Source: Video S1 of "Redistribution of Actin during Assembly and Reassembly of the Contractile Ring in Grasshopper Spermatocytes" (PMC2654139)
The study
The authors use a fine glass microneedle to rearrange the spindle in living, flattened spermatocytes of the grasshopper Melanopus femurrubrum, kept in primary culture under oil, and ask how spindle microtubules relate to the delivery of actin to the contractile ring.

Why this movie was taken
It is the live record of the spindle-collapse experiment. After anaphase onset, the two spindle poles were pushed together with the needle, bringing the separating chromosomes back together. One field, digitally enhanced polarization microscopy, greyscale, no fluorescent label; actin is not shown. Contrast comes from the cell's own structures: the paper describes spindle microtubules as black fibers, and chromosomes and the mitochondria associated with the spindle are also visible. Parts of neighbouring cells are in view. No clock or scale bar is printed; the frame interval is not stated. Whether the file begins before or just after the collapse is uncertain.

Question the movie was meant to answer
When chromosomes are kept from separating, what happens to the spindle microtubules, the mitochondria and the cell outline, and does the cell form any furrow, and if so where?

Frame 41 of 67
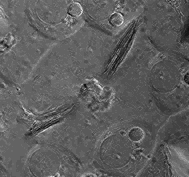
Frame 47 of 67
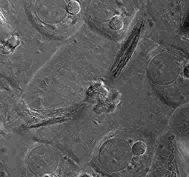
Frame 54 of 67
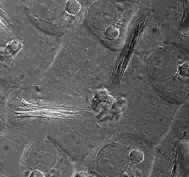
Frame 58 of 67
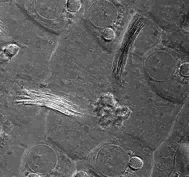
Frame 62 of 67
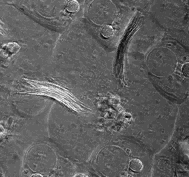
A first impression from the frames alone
The straight bundle-chromosome-bundle axis folds at the chromosomes as the bundles lengthen. Seen: the two bundles start nearly in line. Their outer ends stay near the corners while the chromosome mass moves off the line joining them, so the axis becomes strongly angled. Each bundle then bows as well. Inference: this geometry fits lengthening struts held between two cortical anchors and buckling at the chromosome hinge, rather than bundles pulling on the chromosomes. The arrays may be under compression, pushing like an elongating anaphase spindle. Cytoplasmic flow or the ingressing border could give the same displacement.

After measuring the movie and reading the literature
Spindle axis folds, then bundles bend at furrows
In one grasshopper cell whose chromosomes could not part, the straight line of two growing microtubule bundles folded to a sharp angle, mostly before the new side furrows reached the bundles, and both bundles then bowed once the furrows arrived; what drives the fold is untested.

What cannot be settled comes first: no bundle was cut, growth and furrowing were not blocked, and cytoplasmic flow was not measurable. The movie gives shape and order of events in one cell, not force.

After the spindle is collapsed, two microtubule bundles grow from one chromosome cluster. The first reader said that this straight axis folds at the chromosomes between fixed ends, like compressed struts.

The fold is real, in 1 of 1 cell. The tip-chromosome-tip angle is about 175 degrees at the start, 148 at frame 38 and 78 at frame 67, with hand error of 3-5 degrees; the chromosomes finish 80 pixels off the line joining the tips. Both bundles lengthen and bow.

Three parts fail. Folding begins by frame 16. The left outer end moves about 50 pixels, while neighbour fiducials move under 10. The tips separate until about frame 50, so much of the fold develops without shortening between the ends.

I tested whether furrows explain it. Furrow walls touch the right bundle from both sides by about frames 52-53 and reach the left by about 55-57. Bowing appears within a few frames in both bundles (left from 55-56, right from 57) and lies along the bundles, from furrow level inward. But about 62 of the 99 degrees of folding came before frame 54. This goes against furrow contact as the cause of the fold, and limits that idea to the late bowing. Compression after frame 50 would also fit the bowing. A contrast or time jump at frame 53/54 is close to its onset, though bending continues for many frames afterwards.

Other movies do not repeat the test. In Video S2 one bundle swings about 40 degrees with no opposing partner, so rotation does not need two struts. Video S11 and Fig. 8A show a collapsed spindle moved to one side, with a single pocket. Two fixed cells in Fig. 1C have angled arms, less sharply than this cell.

The paper pictures the angle and curved bundles in Fig. 1B and reports lengthening, membrane budding and mid-bundle furrows; the passages I read do not measure or explain the fold. Bending of elongating anaphase arrays is known in worm oocytes and yeast, and in cultured cells tilt precedes furrowing. What remains new is a measured sequence in one cell: fold, furrow contact, bowing. The next step is to measure this order in the other collapsed cells, then cut one bundle.

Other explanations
1. Compressed struts buckling at a chromosome hinge between fixed anchors. For: lengthening, early fold before furrow contact, tips approaching from 163 to 130 px after f50, both bundles bowing; the paper describes microtubules pushing mitochondria outward and budding the membrane. Against: left tip moves about 50 px; tips separate while about 50 deg of the fold develops (to f50); late bends are along the bundles. Strict form about 15%; some compression contributing about 55%.

2. Bundles pulling the chromosomes. Against: they lengthen, bow, and the chromosomes leave the tip-tip line. About 3%.

3. Cytoplasmic flow or neighbour crowding. For: body shift and neighbour movements. Against: chromosomes move more than the body; flow not measurable, so neither shown nor excluded. About 15% as main cause.

4. Drift, focus or contrast artefact. Against: internal angles, continuous across f53/54. The bowing onset sits near that jump, but the right bundle bends progressively over f57-65, with no further jump. About 2%.

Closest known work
Nearest: PMC2654139 (source; opened). Same cell; the bent shape is pictured, with lengthening and mid-bundle furrows reported. Left as new: the numbers, the moving left tip, and the order fold, furrow contact, bowing, in one cell.

PMC10775986 (opened by keyword): crosslinker-depleted C. elegans oocyte anaphase spindles bend into a U; bending is reduced by myosin depletion and begins before membrane invagination. Same: elongating anaphase array bends, partly before furrowing. Differs: mutant single spindle, no manipulation.

PMC4290452 (opened by keyword): fission yeast anaphase spindles elongate against compression and can buckle. Differs: yeast, force evidence from cited severing.

PMC13081819 (preprint, opened by keyword): mammalian midzone bundles move outward under needle pulls, partly buckling. Differs: imposed force.

PMC4949487 (opened by keyword): HeLa/MDCK spindle tilt varies with furrow shape but precedes ingression; authors reject the furrow physically pushing the spindle. A caution against my furrow inference.

Ris 1949 and earlier Alsop and Zhang papers were not found or opened.

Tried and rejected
Furrows as cause of the whole fold: came out against, since about 62 of 99 deg precede furrow contact.

Fixed outer anchors: rejected for the left bundle. Whole fold at the chromosomes: rejected for late frames.

Cytoplasmic flow: a check stopped with an error and its below-right window overlapped the chromosomes; clean windows in a check gave peaks close to the second peak. Unmeasured, not absent.

Whole-frame registration: not usable because neighbours move independently.

S11 as a second collapse case: not comparable (Fig. 8A).

Rates as speeds: rejected because frames and panel times are not proportional.

